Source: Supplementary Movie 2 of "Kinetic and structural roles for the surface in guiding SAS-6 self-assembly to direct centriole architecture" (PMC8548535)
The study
The authors use high-speed atomic force microscopy (PORT-HS-AFM) to film single molecules of SAS-6, the protein that builds the ninefold ring polymers of the centriole cartwheel. It is a cell-free experiment: purified Chlamydomonas reinhardtii SAS-6 (head domain plus coiled coil, without the unstructured C-terminal part) lies in buffer on a flat mica surface, in a setup kept at 6-10 °C. SAS-6 homodimers bind one another through their head domains; their coiled coils form the spokes.

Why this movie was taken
It follows one ring pre-formed on the mica. For this type of recording, dilute protein (about 14 nM) was incubated on mica for 40 min and rinsed before imaging. There is no fluorescent marker: colour reports height, from dark (low) to bright (high). Head domains make up the ring and spokes project outward from it. Single panel; the printed clock gives seconds from the start of recording, 0 to 202.2 s, with about 2.56 s per scan. Frames are repeated in the file. Scale bar 20 nm.

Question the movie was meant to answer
How does a pre-formed SAS-6 ring behave over time on the surface, and does its shape or composition change?

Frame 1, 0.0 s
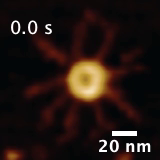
SAS-6 homodimers have joined here into a closed ring, the basic layer of the centriole cartwheel. In each homodimer, a long coiled coil pairs two subunits and leaves two head domains free to bind the heads of neighbouring dimers. Each head-head contact is weak and reversible, as known from other work, but closing a ring gives every dimer two partners, which should stabilise it. In cells, stacked ninefold rings help set the centriole's ninefold symmetry. This movie asks whether one ring, already formed on mica and with loose protein rinsed away, keeps its shape and its number of dimers.

At the start, the heads form a tall, continuous, nearly round wall with a lower centre and no visible gap. The rim is not equally high all round, which could reflect uneven seating of the heads or scanning. Much lower coiled coils lie outward on the mica for roughly 35 nm. I can trace about nine; a faint extra segment on one side could be a tenth spoke or a stray piece of protein, so this frame does not settle the symmetry. The spokes are unevenly spaced and several bend, with two linked by a faint arch near their tips, suggesting flexible coiled coils variably held by the surface. Taller material at the field's edge is probably other adsorbed SAS-6.

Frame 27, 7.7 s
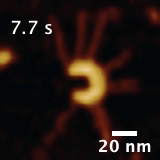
The SAS-6 ring has broken open and probably lost homodimers. The head wall is still closed at 2.6 s. By 5.1 s it has a notch on the side where one spoke used to emerge, and by 7.7 s it is a C with a wide gap and mica-level floor. So at least one head-head contact gave way within a single scan, and the gap widened over the next. The remaining arc keeps roughly its original curvature and width, so missing subunits explain the gap better than uncurling. The spokes agree: about seven remain, none at the gap, against about nine before, although a thick one could be two coiled coils side by side.

Once one contact breaks, the end dimers have only one partner each and should leave more easily, with little loose protein to replace them. Tip force may have helped. Departing dimers are not resolved, and the tall particle nearby cannot be identified as one. The remaining spokes have swung to new angles, so the surface holds them only loosely.

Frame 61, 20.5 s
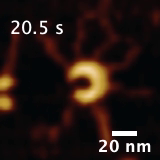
The broken SAS-6 ring now holds as an open C, with no sign that it is either unravelling further or resealing. Through five more scans the head arc keeps its curvature and its gap, and only the end heads shift, one hooking slightly inward at times. The surviving head-head contacts therefore outlast the one that failed, and the arc's curvature does not require a closed ring. Surface adhesion probably helps keep it in place.

About seven coiled coils remain traceable, so no further dimer loss is evident. They swing, bend and briefly fade between scans, probably because they attach and detach from mica while their heads stay fixed. The bent segments near their tips could also include loose protein.

The nearby tall particle now looks like SAS-6: it carries a spoke-like extension and shifts position between scans. By 20.5 s two tall spots lie at the edge facing the gap. They may be a mobile homodimer or small oligomer, but whether they came from this ring is unknown, and they have not joined it.

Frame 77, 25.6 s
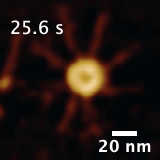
The SAS-6 arc has closed again into a ring, so breakage was reversible even with most loose protein rinsed away. At 23.0 s the heads still form a C, its ends somewhat closer together. By 25.6 s the wall is continuous, so closure took about one scan.

The new ring looks slightly smaller than the C, and its lumen is narrower and no longer reads down to mica, perhaps because the tip cannot reach the floor. Seven coiled coils are clear, with a faint possible eighth on the former gap side. One explanation is that the end heads bound each other, giving a tighter ring with fewer dimers than the original; this would fit flexible head-head contacts. The other is that a dimer filled the gap. The nearby SAS-6 particle has lost most of its second tall spot, but no transfer is resolved and its spoke-like extension remains, so its role is a guess.

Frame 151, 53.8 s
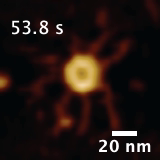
The re-formed SAS-6 ring holds. For the 28 s since it closed, already longer than the C lasted, the head wall shows no gap and stays smaller than the original ring, so closure produced a stable assembly rather than a brief contact between loose ends. Its outline varies slightly between scans without lasting change, as expected of flexible heads and scan noise. The lumen reads a little deeper now, but it also varied earlier.

Spoke counts now favour about eight homodimers: an eighth coiled coil, only faint at closure, recurs at 35.8 and 38.4 s and is traceable again here. That would fit an eightfold ring, one dimer fewer than the probable original nine. The C may have held eight with one spoke hidden, or gained one on closing; the count alone cannot decide.

The coiled coils keep swinging, two running nearly parallel at 46.1 s and then fanning apart. A taller spot beside one spoke now is probably loose protein or a folded coiled coil.

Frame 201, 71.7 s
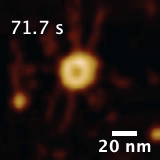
The re-formed SAS-6 ring stays closed and similar in size, now 46 s after resealing, while free SAS-6 moves about beside it. The neighbouring particle, partly cut off by the field's edge through 64.0 s in this interval, comes fully into view at 66.6 s as two touching tall lobes. By 71.7 s it has moved nearly 20 nm relative to the ring and appears as one compact tall spot, with a low tail roughly 40 nm long. Two heads on one coiled coil would look like this, so it is probably a single homodimer sliding or hopping over the mica. It had already come into full view once, at 30.7 s, and withdrawn, so it is mobile rather than tethered at the edge. It remains apart from the ring, which offers no open end to bind. Another tall spot has appeared at the opposite edge, so mobile protein survived the rinse, making dimer capture plausible as a route to the earlier closure, though still unseen.

Seven to eight spokes remain traceable as they swing, briefly pairing or touching at their tips, so there is no sign of dimer exchange. The extra spot beside one spoke was transient.

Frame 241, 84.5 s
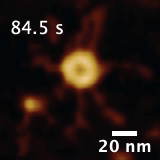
The re-formed SAS-6 ring stays closed, now about 59 s after resealing, while the loose SAS-6 beside it turns around without joining. That neighbour's tail points along one side of its tall head region through 76.8 s, when its far end meets the tip of a ring spoke in a bent arch. By 79.4 s the tail extends the opposite way, although the heads have moved only a few nanometres. Most likely the coiled coil detached from the mica and swung round the heads, which fits a homodimer. The touch with the spoke tip was brief, so it was probably just two coiled coils crossing. The heads now show a shoulder and a second faint extension, so a second dimer is not excluded.

About eight ring spokes can be followed at 74.2 and 79.4 s, supporting the eightfold reading. Roughly seven are clear now, two of them meeting at their tips, but with the wall unbroken this is probably intermittent surface contact rather than dimer loss.

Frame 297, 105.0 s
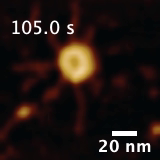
The re-formed SAS-6 ring stays intact, now about 79 s after resealing, and late in the interval it appears to slide as a unit. Eight coiled coils can be traced at 94.7 and 97.3 s, including the one unclear at 84.5 s, so that spoke had faded rather than left. This strengthens the eightfold reading, with no sign of dimer gain or loss.

Between 99.8 and 105.0 s the head wall moves roughly 6 nm. Neighbouring particles do not move in the same way, so drift alone is unlikely to explain it. The ring's outline looks slightly more angular, but it does not open. The spokes on the side it moved away from are now broken into faint segments, perhaps because these coiled coils lost contact with mica, possibly helped by the tip. The head-head contacts therefore seem to hold more firmly than surface adhesion.

The neighbouring SAS-6 keeps swinging its tail from side to side. One ring spoke reaches close to its heads from 99.8 s, but its heads stay apart from the closed wall.

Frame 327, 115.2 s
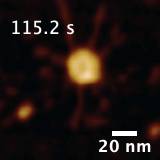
The re-formed SAS-6 ring has become smaller again, and it may have lost another homodimer. At 107.5 s a low groove runs from the lumen through one side of the head wall, giving a horseshoe shape, but it never reaches mica level as the first gap did. One head-head contact may have loosened or opened during the scan, or a pair of heads may have dipped. By 110.1 s the wall is continuous again. The ring is now about 28 nm across, against roughly 30-33 nm at 105.0 s, more angular, with a lumen barely resolved, probably because the tip cannot enter it.

About eight coiled coils are still traceable at 107.5 s, but only five or six are clear now, among loose fragments. Poor surface contact could hide some, so the eightfold reading no longer holds securely. A tall particle seen only at 107.5 s, over 70 nm away, cannot be identified as a departing dimer.

The ring has slid another 7 nm or so, while the neighbouring SAS-6 heads stay almost in place.

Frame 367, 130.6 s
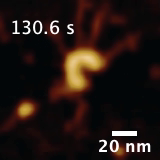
The SAS-6 ring has broken open a second time, but this time without clear loss of homodimers. It was still closed at 128.0 s, and one scan later, at 130.6 s, the heads form a C with a broad gap down to mica level. At least one head-head contact therefore failed within about 2.6 s. The end arms have spread, so the C spans about 32 nm against 26-28 nm for the compact ring, as though strain in the tight ring relaxed. The heads still cover at least as much surface as the closed wall did, so one opened contact and spreading arms can account for the gap. The first break was different, as it removed about a fifth of the head area.

About seven coiled coils were traceable at 122.9 and 125.4 s, so the five or six at 115.2 s were an undercount. About six can be followed now, and low material beside one arm may hide another. A ring that had already come down to seven dimers when it shrank at 107.5-110.1 s would fit, though spoke fading limits the count.

At 117.8 s a tall particle, possibly mobile SAS-6, touched the outer wall, but it had gone by 120.3 s and the ring stayed closed for four scans after that contact, so a causal role is unsupported. The neighbouring SAS-6 stays apart.

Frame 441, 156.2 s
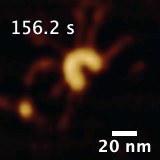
The SAS-6 assembly has stayed an open C for about 26 s, already longer than the first open phase, so its remaining head-head contacts hold without ring closure. Its arms flex: from 143.4 s the free ends draw together, and at 145.9 s only a low bridge and a notch separate them from closure, but by 148.5 s the gap is wide again. They nearly meet a second time at 153.6 s and are apart now. Neither bridge reaches the height of the closed wall, so the end heads may have met briefly without forming a lasting bond, or simply passed close, perhaps nudged by the tip. The arc as a whole stays in place, shifting only about 1 nm between scans, so it is the arms that move.

About seven coiled coils can be traced at 133.1 and 140.8 s, so one was probably hidden at 130.6 s. About seven were also visible just before the break, which agrees with one contact opening and the arc spreading without dimer loss. If the ring held eight, one dimer left.

The spokes keep swinging, and one is sharply bent now. Another reaches close to the neighbouring SAS-6 at 138.2-148.5 s. That neighbour jumps about 15 nm at 153.6 s and is back now, always on the side away from the gap, so no dimer has joined the free ends.

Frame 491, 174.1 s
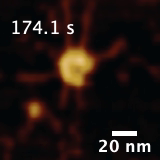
The SAS-6 arc is drawing its two ends together and may be resealing, after about 41 s as an open C. The end arms flexed first without net progress: one hooked inward by 166.4 s, but the gap was wide again at 171.5 s. Within the next scan the ends nearly met, so the assembly is now roughly 28 by 32 nm, with a shallow lumen no longer reading down to mica. A notch remains in the outer wall and the bridge between the ends is lower than a closed wall, so this could be a new head-head bond or, as at 145.9 and 153.6 s, a passing approach.

About seven coiled coils are traceable, one faint, and no tall particle has reached the gap. That favours the arc's own end heads meeting over capture of a dimer; if they bind, a sevenfold ring is possible.

The assembly has also slid about 5 nm in this one scan, after holding its place to within 1-2 nm per scan since it opened, so its grip on the mica may be loosening. The neighbouring SAS-6 has shifted about 8 nm the other way, so this is not drift, but it remains on the far side from the gap. A ring spoke touched its heads at 171.5 s without lasting attachment. Its two extensions now make a second dimer more plausible, unless one is a loose coiled coil.

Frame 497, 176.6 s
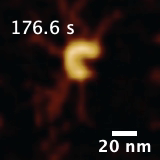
The attempted resealing did not hold: the SAS-6 arc is a wide-open C again one scan after its ends nearly met. The notch left at 174.1 s has widened into a gap about 10 nm across that runs down towards mica, on the same side as before. The earlier contact was therefore probably a passing approach or a bond too weak to last. The rest of the head wall stays continuous and no loss of heads is evident, so flexing of the arms explains the change better than dimer loss. The whole arc has also shifted roughly 7 nm, suggesting that it holds together better than it holds to the surface.

The neighbouring SAS-6 has lost its tall head spot, leaving only low, streaky material. It probably hopped away or desorbed, perhaps pushed by the tip; the arc shows no clear added heads to suggest capture. About six coiled coils are traceable. The spoke that lay towards this neighbour may have swung into a thick band, possibly two coiled coils together.

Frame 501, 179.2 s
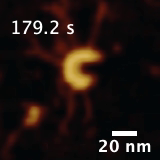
The SAS-6 arc stays an open C, so the near-closure at 174.1 s left no lasting bond. Its heads remain one continuous curve, with the gap still about 10 nm wide and the lumen open to mica. The arms have relaxed into a rounder arc without obvious loss of heads. The arc has slid another 7 nm or so, with no matching shift in the spot at the field's edge, so it probably moves as a unit with its head-head contacts intact.

The neighbouring SAS-6 is back as two touching lobes with a low tail, nearly 40 nm from the arc on the side away from the gap. It had therefore probably lifted or moved during the previous scan rather than left, though a different molecule could have landed. The thick band has given way to one thin spoke, so it may have included this mobile protein instead of two of the arc's coiled coils. Five or six spokes are traceable, too few to prove loss given their fading.

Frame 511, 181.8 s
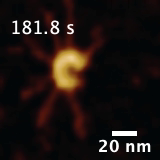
The open SAS-6 arc is curling toward closure again, without sealing. The end dimer on one arm has swung inward, so the gap has shrunk from about 10 nm to a notch of roughly 6 nm, and the lumen no longer reads down to mica. A coiled coil now leaves the outer corner of that arm, which suggests the end dimer has turned its free head toward the opposite end. The other heads stay in one continuous curve, so flexing across existing contacts explains this better than a new subunit. Similar approaches have failed before.

Seven coiled coils now fan out clearly, so the five or six at 179.2 s were an undercount and no dimer loss is evident. If the ends bind, a sevenfold ring is likely. The arc has slid another 8 nm or so, while the low spot near the field's edge stays put.

The neighbouring SAS-6 has vanished again, probably desorbed or moved away; the arc has gained no obvious length to suggest capture.

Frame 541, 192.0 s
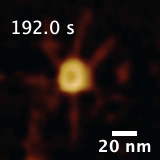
The SAS-6 arc appears to have closed into a ring again after about a minute open, though only one scan shows it. The end dimers first swung apart, reopening the gap to about 12 nm by 186.9 s. At 189.4 s they had come close enough to leave a slit-like lumen with a notch, and the head wall is now continuous, so closure followed wide opening within about two scans. This fits random flexing that occasionally brings free heads into binding range better than steady curling.

The ring is about 27 nm across, much like the compact ring before the second break, with a shallow lumen. A lower shoulder on the former gap side may be heads seated lower, or an overlapping or captured dimer. No tall particle was seen reaching the gap, so binding of the arc's own ends is the simpler explanation. Six or seven coiled coils are traceable, some faint, making a sevenfold ring possible but unproven. The low patch nearby is probably loose protein.

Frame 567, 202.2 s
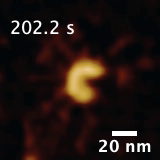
The SAS-6 ring has opened a third time, ending the movie as a C. The closure seen at 192.0 s was real but short-lived: the head wall stays continuous through 197.1 s, at about 27 nm across, so it lasted at least 5 s. Its low shoulder is gone by 194.6 s, which fits end heads settling into place. By 199.7 s one head-head contact has failed, on roughly the same side. The rejoined ends may thus remain the weak point, but the opening first faces some 50 degrees away from the earlier gap, so the ring turned or a neighbouring contact failed.

About seven coiled coils are traceable at 197.1 s, in keeping with a sevenfold ring. The open head arc is about as long as the closed wall, so opening needs no dimer loss. First one arm, then the other reaches out farther, as expected of flexible contacts. A tall particle about 50 nm away at 197.1 s touched nothing.

The assembly has also slid about 14 nm over the last two scans, and most spokes are now broken into faint segments, so its coiled coils probably hold the mica poorly. It has neither fallen apart nor left the surface.

This ring therefore opens and recloses repeatedly, probably shrinking from about nine dimers to eight, then seven, though spoke fading leaves those counts uncertain and tip force may contribute.

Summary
SAS-6 homodimers join through reversible head-head contacts, and their coiled coils project as flexible spokes. The ring began closed, about 32 nm across with probably nine spokes (0.0-2.6 s). A contact failed by 5.1 s, and by 7.7 s the heads formed a C with about a fifth less head area and about seven traceable spokes. The C kept its curvature, then closed at 25.6 s into a ring about 30 nm across, probably of eight dimers. That ring lasted about 80 s. A groove crossed its wall at 107.5 s, and by 110.1 s it was more compact, about 27-28 nm. It was closed at 128.0 s, open at 130.6 s, and flexed as a C for about a minute, nearly closing at 145.9, 153.6 and 174.1 s. It closed again from 192.0 to 197.1 s, perhaps with seven dimers, and reopened by 199.7 s, ending as a C. Throughout, spokes swung and faded as they probably bound and released mica. The open arc held its place at 130.6-171.5 s, then slid about 3-9 nm per scan without falling apart, so its internal contacts seem to hold more firmly than surface adhesion.

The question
The ring changes shape repeatedly, opening into a C and reclosing. This movie shows that clearly: it is closed at 0.0 s, open at 7.7 s, closed at 25.6-128.0 s, open at 130.6 s, closed at 192.0-197.1 s and open at 202.2 s. Composition is answered only partly. Closed rings came in three sizes (about 32, 30 and 27 nm), the later open arcs were shorter along their heads than the first (about 50 against 58 nm), and spoke counts fell (about nine at 0.0 s, eight at 94.7-97.3 s, seven at 140.8 and 197.1 s). Together these suggest stepwise loss of dimers, first at the break at 5.1-7.7 s and again at 107.5-110.1 s, when the closed ring shrank. The breaks at 130.6 and 199.7 s cost no visible head material. Absolute numbers stay uncertain because spokes fade and no departing or arriving dimer was resolved. One ring cannot give rates, nor separate spontaneous opening from opening helped by the tip.

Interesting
First, the ring reclosed when smaller than at the start. Head-head contacts may tolerate several angles, so SAS-6 alone may not enforce ninefold symmetry; in stacked cartwheel-like lattices of the same kind of protein, about 20% of assemblies were eightfold (PMC8217511). I am fairly sure of the smaller size, moderately of eightfold closure and less of sevenfold. Counting heads in many rings at higher resolution, with variants that stiffen or weaken the interface, would test this.

Second, the last two breaks (130.6 and 199.7 s) opened on roughly the same side, away from the side of the first. The rejoined contact may be strained and weak, or scanning may favour that side. The recurrence is only approximate, since the gap's direction turned by tens of degrees once the arc began to slide. Changing scan direction and tip force would separate these.

Third, a mobile neighbour, probably a SAS-6 homodimer, came close and touched spokes without visibly joining, even when the ring was open. It looks like the free dimers in the companion assembly movie, a tall spot with one tail, where dimer addition does occur. Surface position or head orientation may limit capture; one encounter is weak evidence. Adding labelled or size-tagged dimers at varied concentrations to open rings could show whether they fill gaps.

